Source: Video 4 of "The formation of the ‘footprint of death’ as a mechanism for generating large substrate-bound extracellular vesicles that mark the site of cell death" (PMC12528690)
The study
The authors trigger apoptosis in cultured adherent cells, examine the membrane material left on the substrate where the cells had been attached, and test how other cells respond to it.

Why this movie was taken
It belongs to a co-culture test with phagocytes. Mouse embryonic fibroblasts (MEFs) were treated with a BH3-mimetic cocktail (10 µM S63845, 5 µM ABT-737) for 4 h to induce apoptosis, and the cells were then removed by PBS washes and trypsin/EDTA, leaving the substrate-bound material. Bone marrow-derived macrophages (BMDMs) were added. BMDMs carry CellTrace Violet (described as blue, cyan in the frames); MEF-derived material is stained with annexin A5-PE (magenta), which binds exposed phosphatidylserine. Live lattice light sheet microscopy, shown as a single 3D maximum intensity projection in a bounding box; volumes every 2 min; printed clock 0:00:00 to about 1:34:00 (h:min:s). Scale bar 10 µm. The viewing angle differs between the first and last frames, so apparent shifts may come from the viewpoint.

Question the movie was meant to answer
How, if at all, does a macrophage interact with the annexin A5-stained material, and where is that material relative to the cell over time?

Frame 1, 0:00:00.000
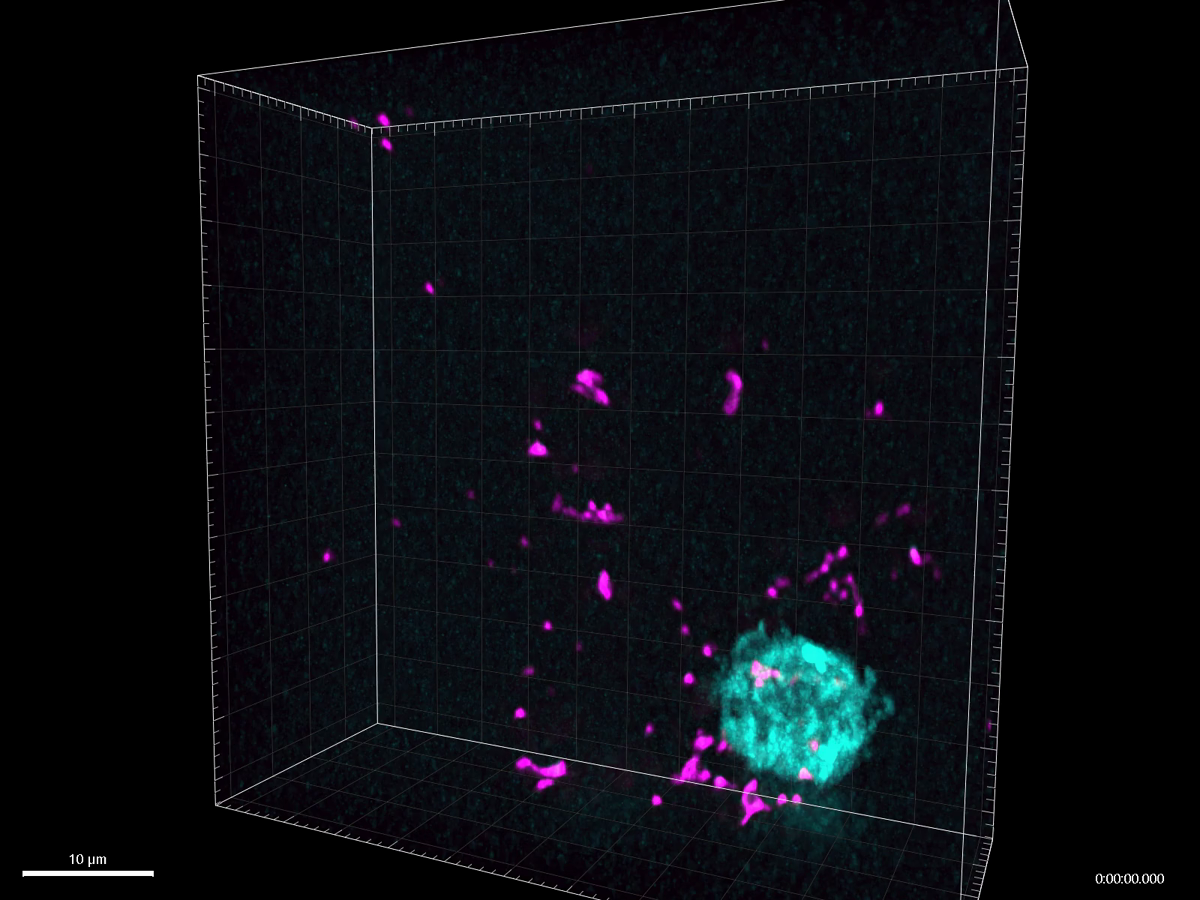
This culture pairs a living phagocyte with what dead fibroblasts left behind. S63845 and ABT-737 block MCL-1 and BCL-2/BCL-XL, freeing BAX and BAK to permeabilise mitochondria and activate caspases. In apoptotic cells generally, caspases activate scramblases and disable flippases, so phosphatidylserine reaches the outer leaflet, where annexin A5 binds it. Macrophages read this lipid as an "eat me" signal, directly or through bridging proteins such as Gas6, and extend actin-driven membrane around the target. The test is whether membrane fragments stuck to the substrate, without a cell body, also draw a macrophage and are engulfed.

At the start, the fibroblast remnants remain as separate puncta, short rods and branched pieces, mostly micrometre-sized or smaller. Some lie in rows, probably tracing former retraction fibres or adhesive edges. One CellTrace-labelled macrophage, about 12–13 µm across, is compact and rounded, with ruffles and short projections at its margin; it has probably not spread fully. It already sits among the remnants, with a cluster along one side and a few annexin A5-positive spots overlapping its body. Those spots could be engulfed, surface-bound or beneath the cell, since a projection collapses depth. Most remnants remain clear of it, so later loss or movement can be followed.

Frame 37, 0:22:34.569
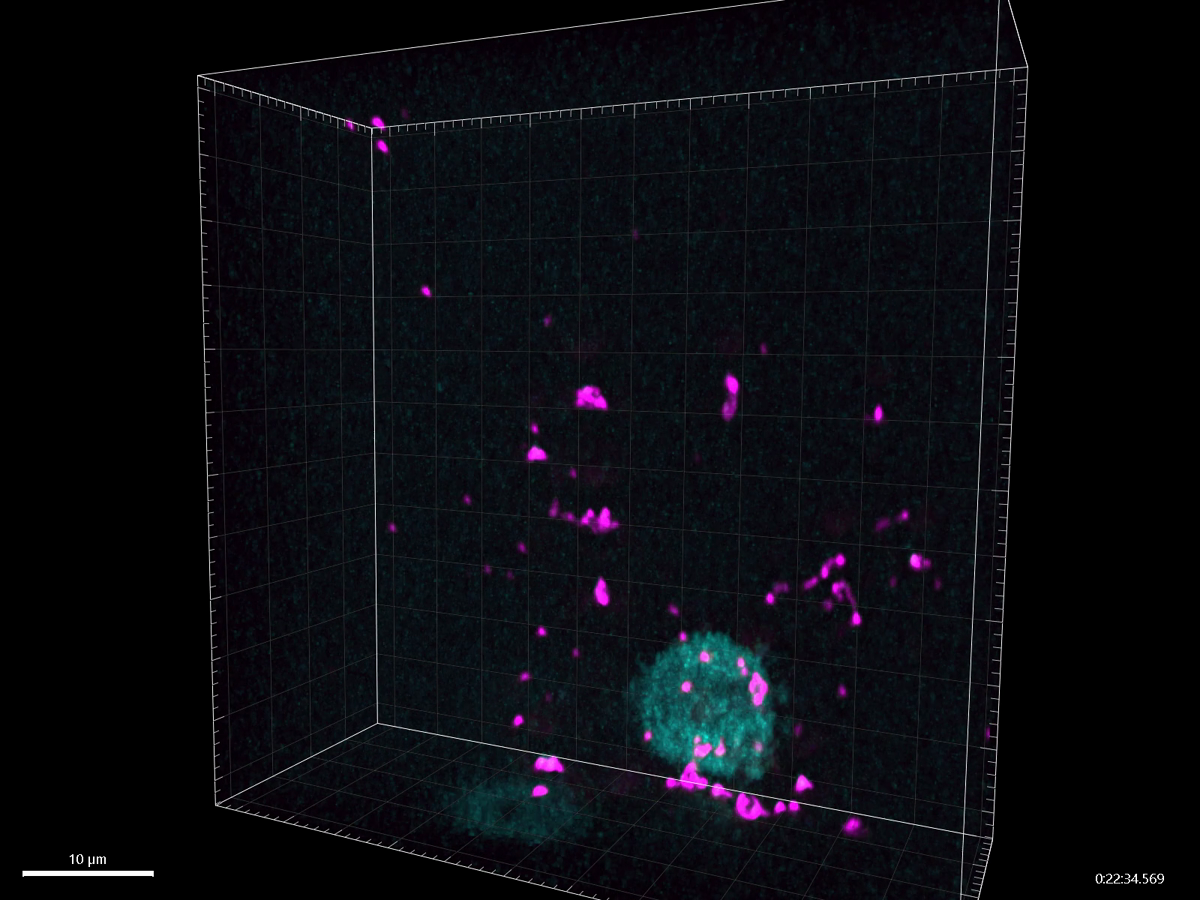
The macrophage is moving over the remnants and probing them, without yet clearly gathering them up. It stays rounded, its ruffled margin smooths, and after shifting back and forth it jumps about 6 µm at 20–22 min toward the neighbouring puncta, several of which now lie within its outline.

The largest annexin A5-positive piece over its body stays almost fixed relative to the surrounding remnants while the cell slides past, ending near the trailing side. This favours substrate attachment over cargo held inside, which should travel with the cell. That piece still changes from branched to rod-like to compact and ring-like, perhaps because macrophage actin tugs at it; however, a cluster far from any macrophage also becomes more compact, so flexible membrane may reshape alone. A few smaller puncta over the cell change position and could be surface-bound or internalised; one appears to keep to the cell's lower margin.

A faint, diffuse CellTrace signal beside another remnant is probably a second macrophage, mostly outside the sharply imaged volume. Most distant remnants persist, so phosphatidylserine exposure alone has not led to rapid clearance here.

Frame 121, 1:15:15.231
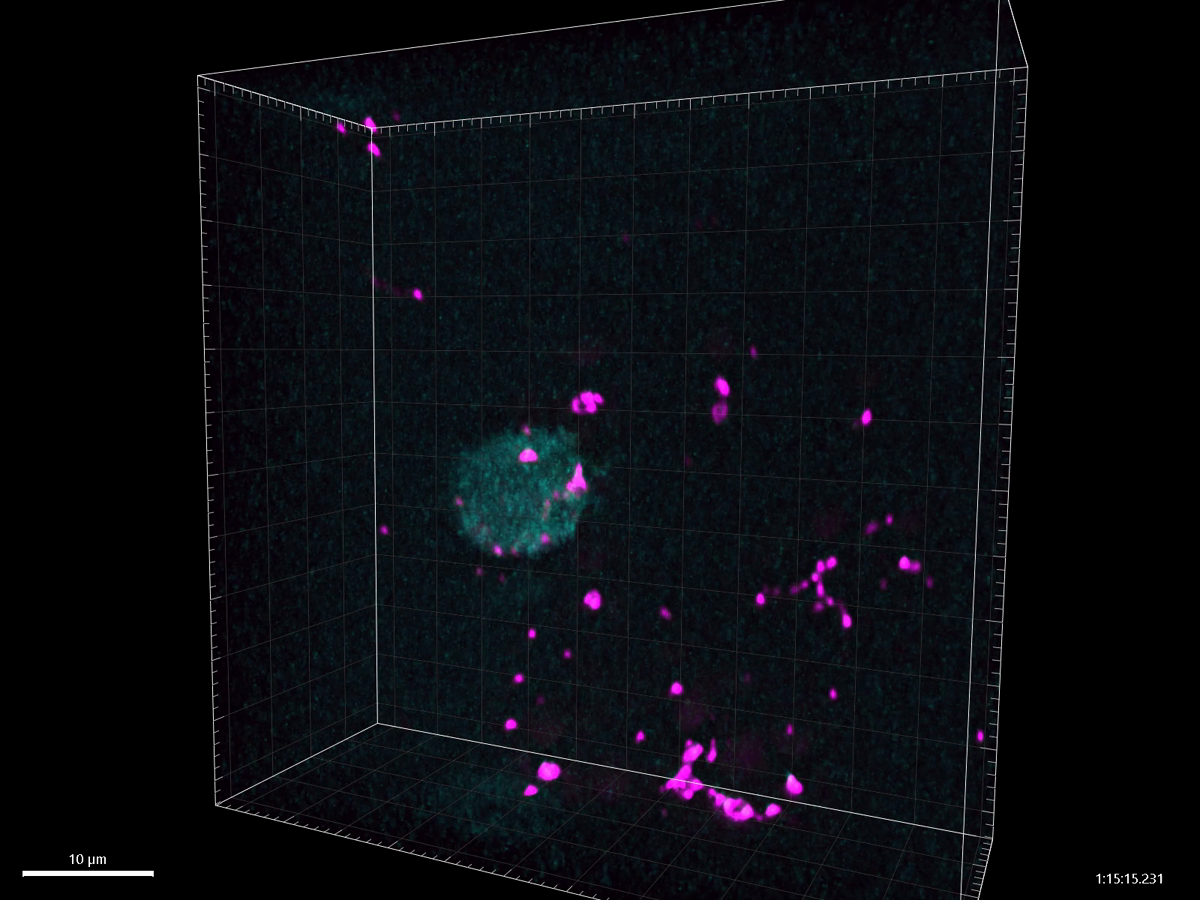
The macrophage is now pulling remnants loose and carrying them. It advances about 22 µm in bursts, jumping 6–7 µm at about 28–30 min and again at 52–54 min, with smaller to-and-fro shifts between. The large annexin A5-positive piece leaves its site in the first burst and reappears as smaller bodies that travel with the cell's trailing half, so its attachment to the substrate was only temporary. Two puncta beside that site hold through more than 20 min of contact, then go with the cell in the second burst. Actin-driven pulling probably broke these adhesions, but a projection cannot separate engulfed cargo from surface-held cargo.

Collection is selective. One punctum stays behind when the cell leaves, and a larger piece it crosses also remains, now rounder. The next beaded cluster is later missing from its original place, while a peaked mass with a beaded tail sits at the cell's edge, probably that cluster under traction, perhaps joined by earlier cargo.

A larger CellTrace-positive cell crosses the field at roughly 2 µm/min, possibly loosely attached, and the remnant it overlaps stays put. Overlap alone therefore does not ensure removal; adhesion strength and contact probably matter.

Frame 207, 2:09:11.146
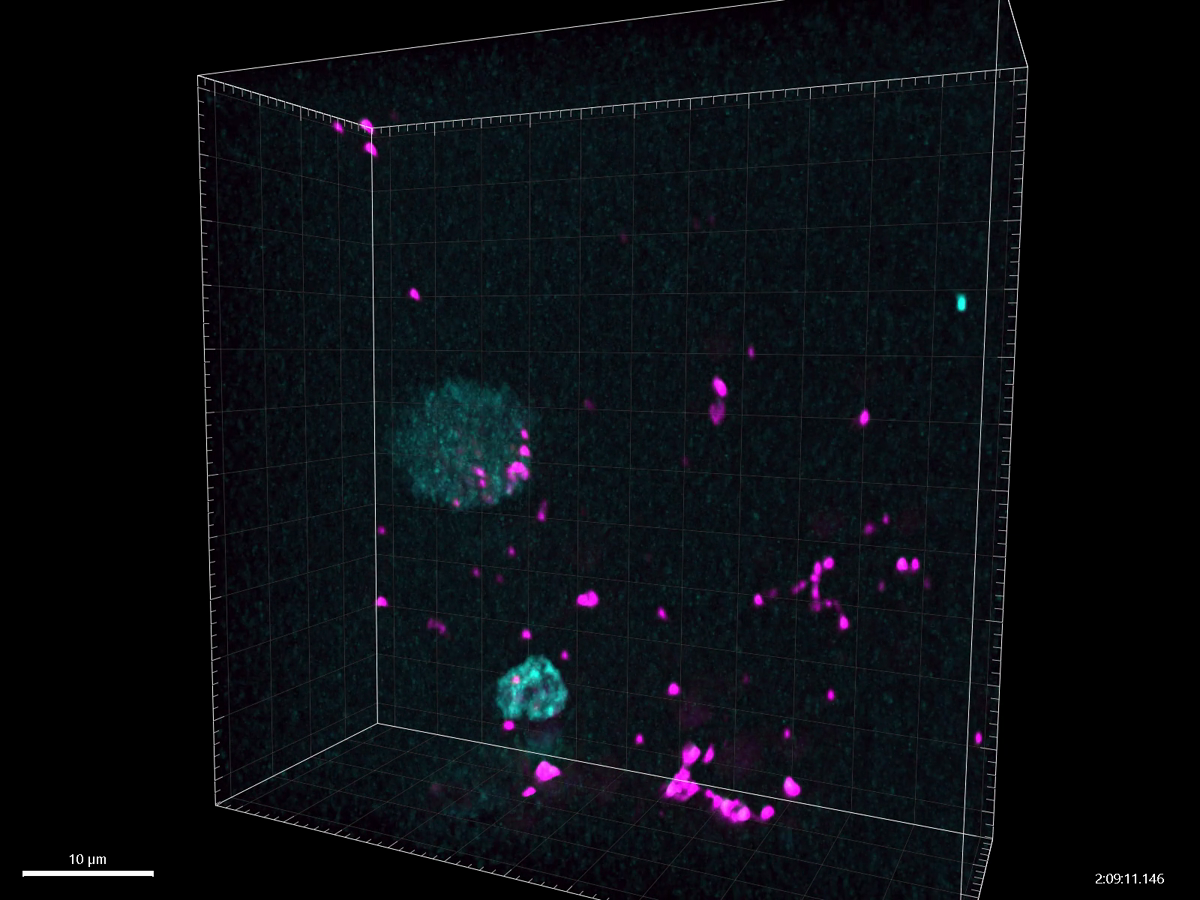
The macrophage collects another remnant cluster and carries it away, repeating the pull-and-carry behaviour. It moves about 8 µm to reach the cluster, covers it by about 1:33, and has shifted it off its site by about 1:45, with a short projection beyond it. The cell then backs away, leaving a faint spot at the site. Many annexin A5-positive bodies regroup near its trailing edge, as expected if actin pulling peels the membrane off and rearward flow or uptake gathers it. They look smaller by the end, perhaps from fragmentation or digestion, but engulfment remains unproven.

Removal can also be partial. Two puncta under the cell keep their sites, but the larger one shrinks to about half its size between 1:24 and 1:30 and then stays small, as if part was torn off and carried away. A short rod and small puncta also stay put after the cell leaves, so collection is still selective.

A CellTrace-bright body about 5 µm across, probably a cell fragment or shrunken cell, travels roughly 10 µm in 9 min. The annexin A5 spot within it was already there, so this is overlap, not evidence of pickup. Other annexin A5-positive pieces appear briefly and vanish away from the macrophage, so some material drifts freely.

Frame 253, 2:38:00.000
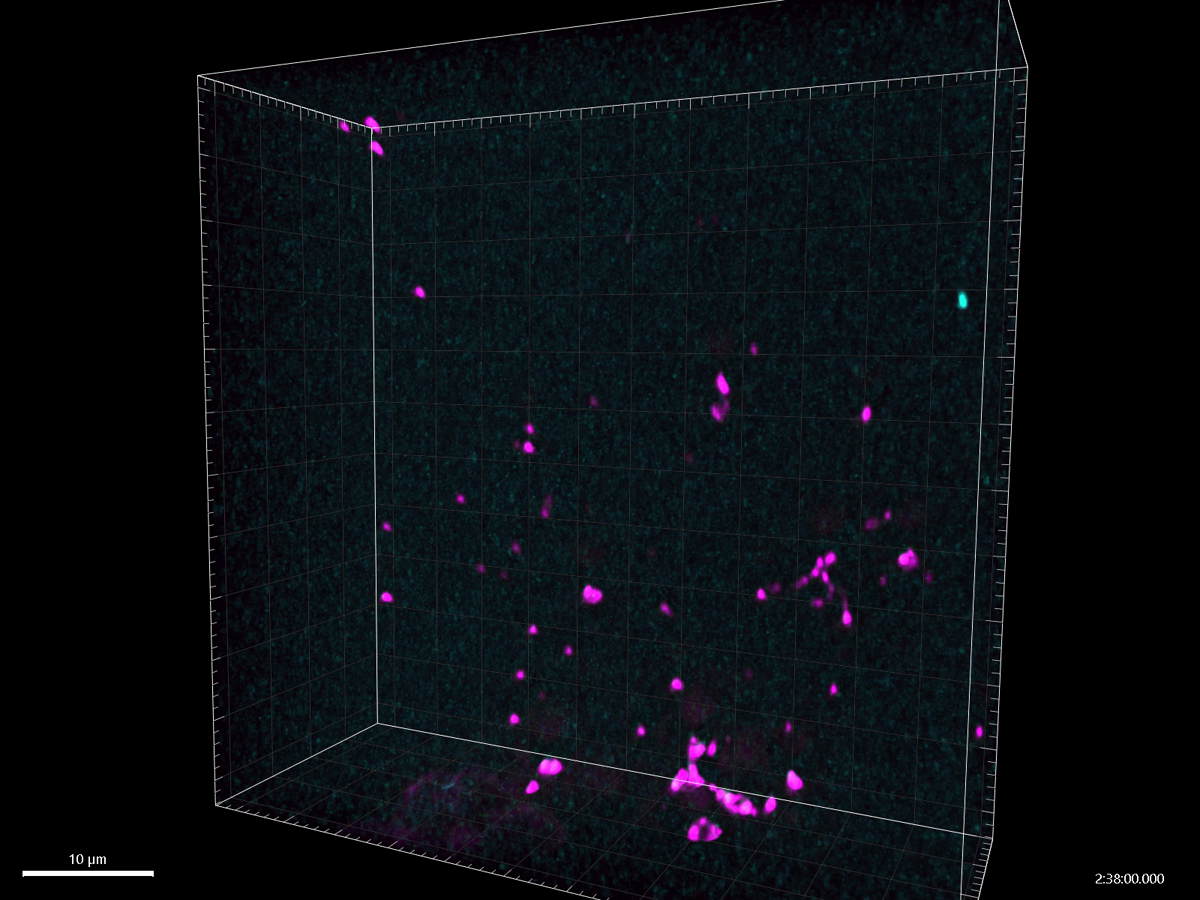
The macrophage carries its collected cargo out of the imaged volume. By 2:18 the annexin A5-positive bodies over it have drawn into a tighter group, as expected if rearward flow or vesicle trafficking gathers them. The cell then travels about 20 µm in 5 min, much faster than before, with a bright cluster still at its rear. This speed may mean weakened adhesion as well as crawling. Moving with the cell shows the cargo is firmly held, but not whether it is engulfed.

Two puncta, with a fainter third, remain exactly where they lay under the macrophage at 2:09, so some remnants resist even prolonged contact. The macrophage also passes another fixed punctum without taking it.

The CellTrace-bright body leaves as well, and the spot it overlapped stays put, confirming there was no pickup. With no macrophage in sharp view, the remaining remnants barely change, which supports contact-driven removal. A ring-shaped, annexin A5-outlined body appears by 2:33, probably a drifting vesicle that settled.

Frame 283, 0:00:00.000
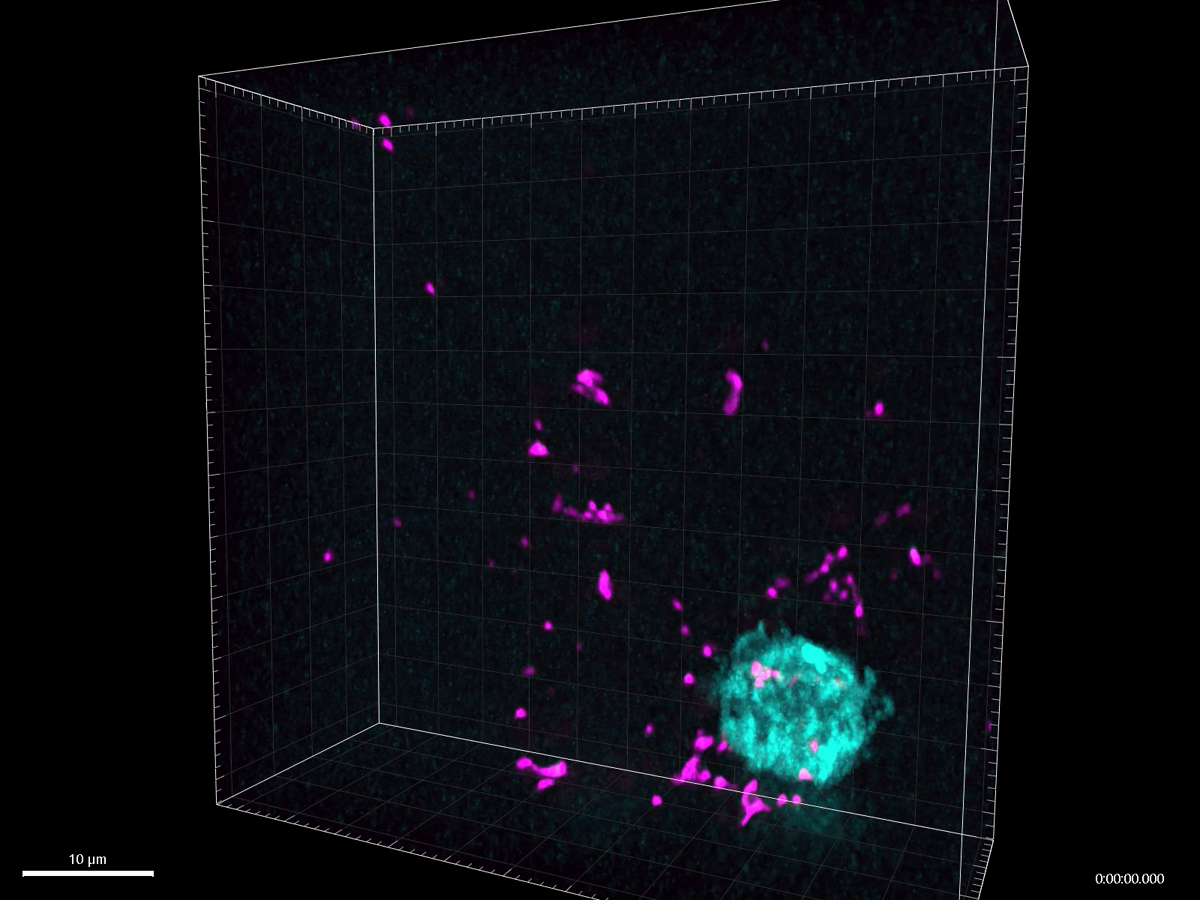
The macrophage has not returned to the remnants: the clock has reset and the recording restarts, so this interval holds no new behaviour. It does allow the net result to be read by comparing end with start.

Removal is patchy. The large annexin A5-positive piece over the cell, two puncta in the row beside it, the beaded cluster and another sizeable cluster farther along are missing from their sites by the end, apart from faint traces. The branched array and many small puncta keep their positions, allowing for a slight viewpoint shift. A spot at the macrophage's lower margin at the start matches a remnant still there at the end, so it probably lay beneath the cell rather than inside it.

Several surviving pieces change from elongated or irregular to compact, rounded bodies, including some away from the macrophage's path. Membrane tension or swelling after adhesions weaken could do this without a phagocyte.

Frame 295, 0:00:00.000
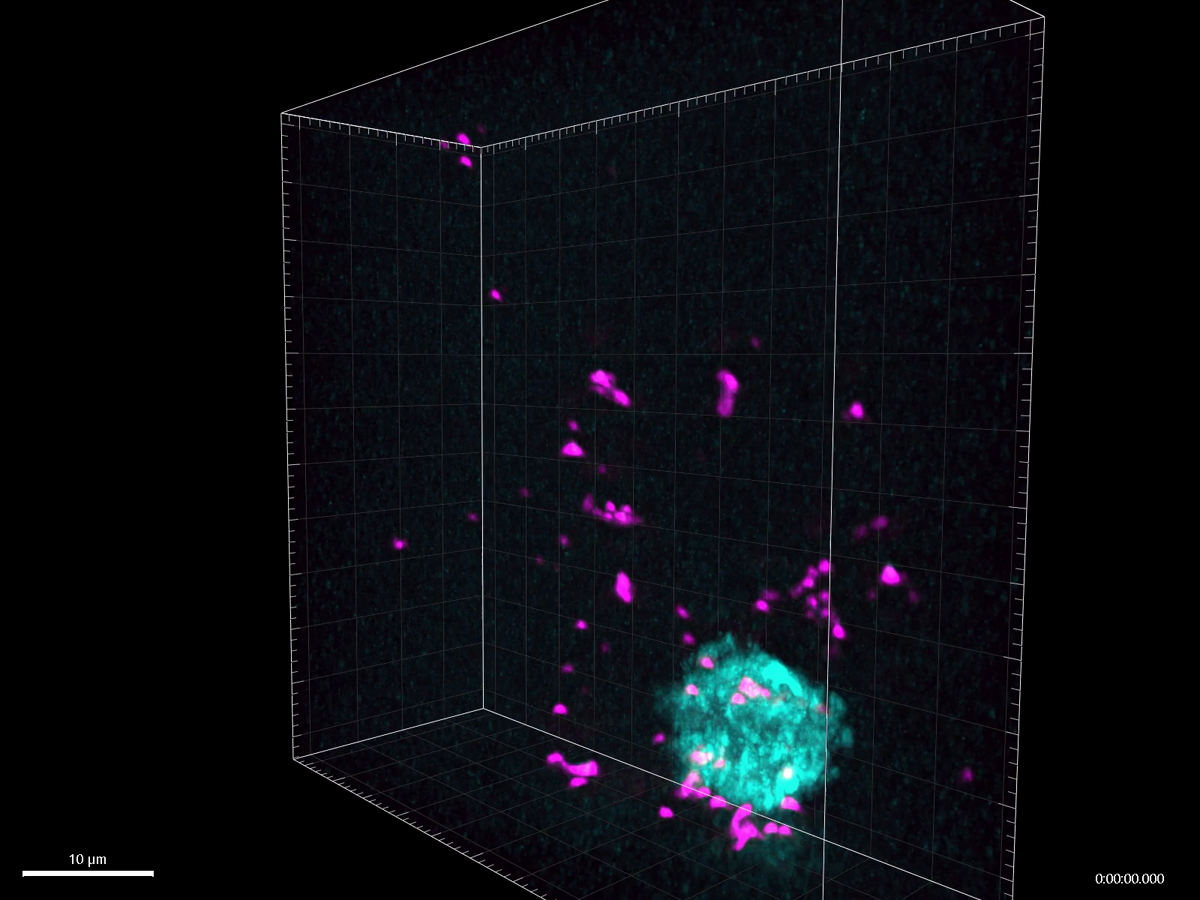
The macrophage has not moved or collected anything, because the clock stays at zero while the viewpoint turns around one volume. The turn gives depth information that a single view lacked. The cell body slides across the remnants, so that two puncta and part of a cluster that were beside it now overlap it. The body therefore stands at a different depth from the remnant layer, as expected for a rounded, poorly spread cell resting on the substrate.

The large annexin A5-positive piece keeps pace with neighbouring substrate-bound puncta rather than with the cell body, and so does the spot at the lower margin. Both probably lie in the remnant layer, at or under the cell's base, so the first note's option of engulfment now looks unlikely for these two at the start. A second spot near that margin is less clear. This strengthens the reading that the large piece was picked up later, but does not show whether it was then internalised.

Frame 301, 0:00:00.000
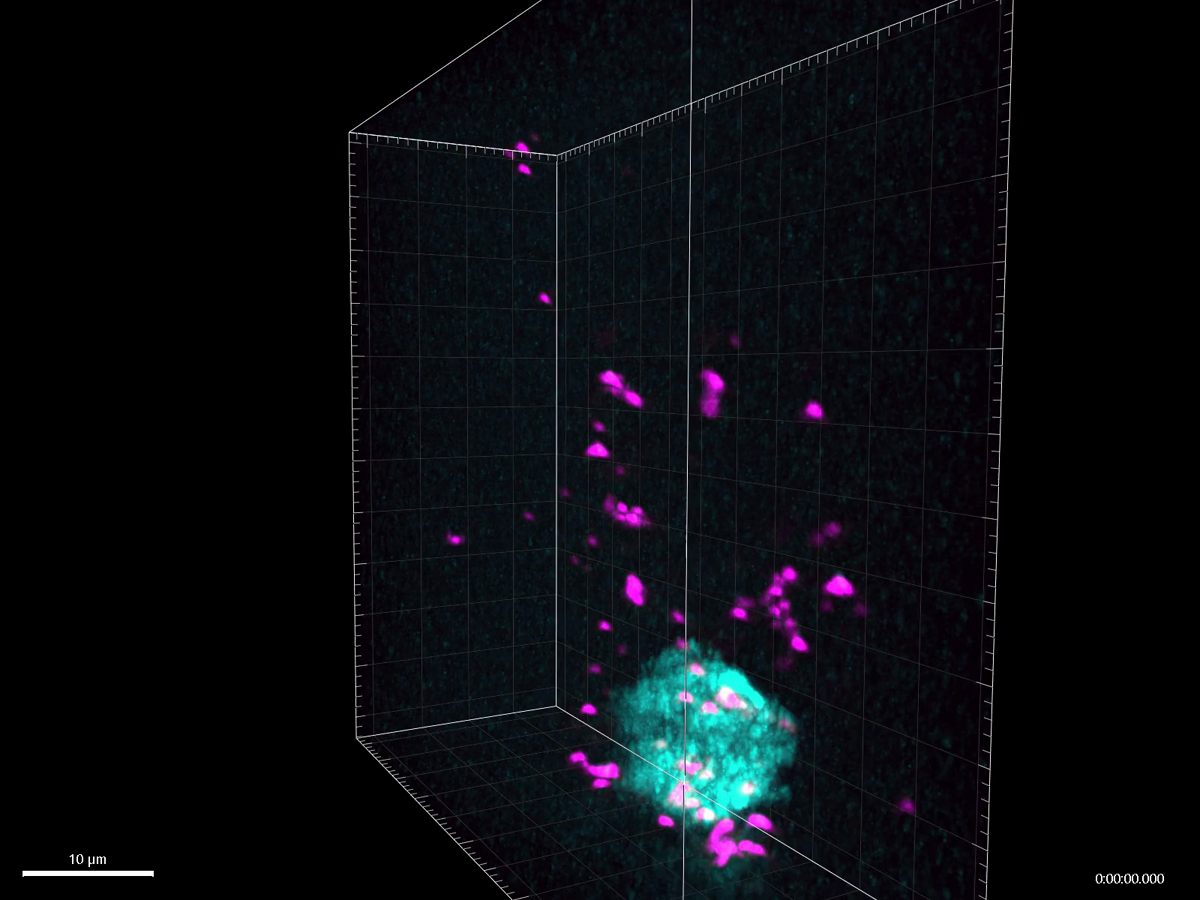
The macrophage and the remnants are unchanged: the clock still reads zero as the viewpoint turns further. The wider angle strengthens the earlier depth reading. The cell body slides over another substrate-bound punctum beside it, while almost all the annexin A5-positive spots across it keep pace with the remnant layer. Most early "contacts" are therefore probably remnants at or under the cell's base, in reach of its adhesive surface but not engulfed.

A bright spot in the lower part of the body may be an exception. It shifts by under 1 µm away from the substrate-bound piece beside it, in the same direction as the cell body. It probably sits above the substrate and could be cargo held on the membrane or already internalised. The large piece now coincides more with a CellTrace-bright region, probably thick or ruffled cytoplasm, showing that overlap can increase without uptake.

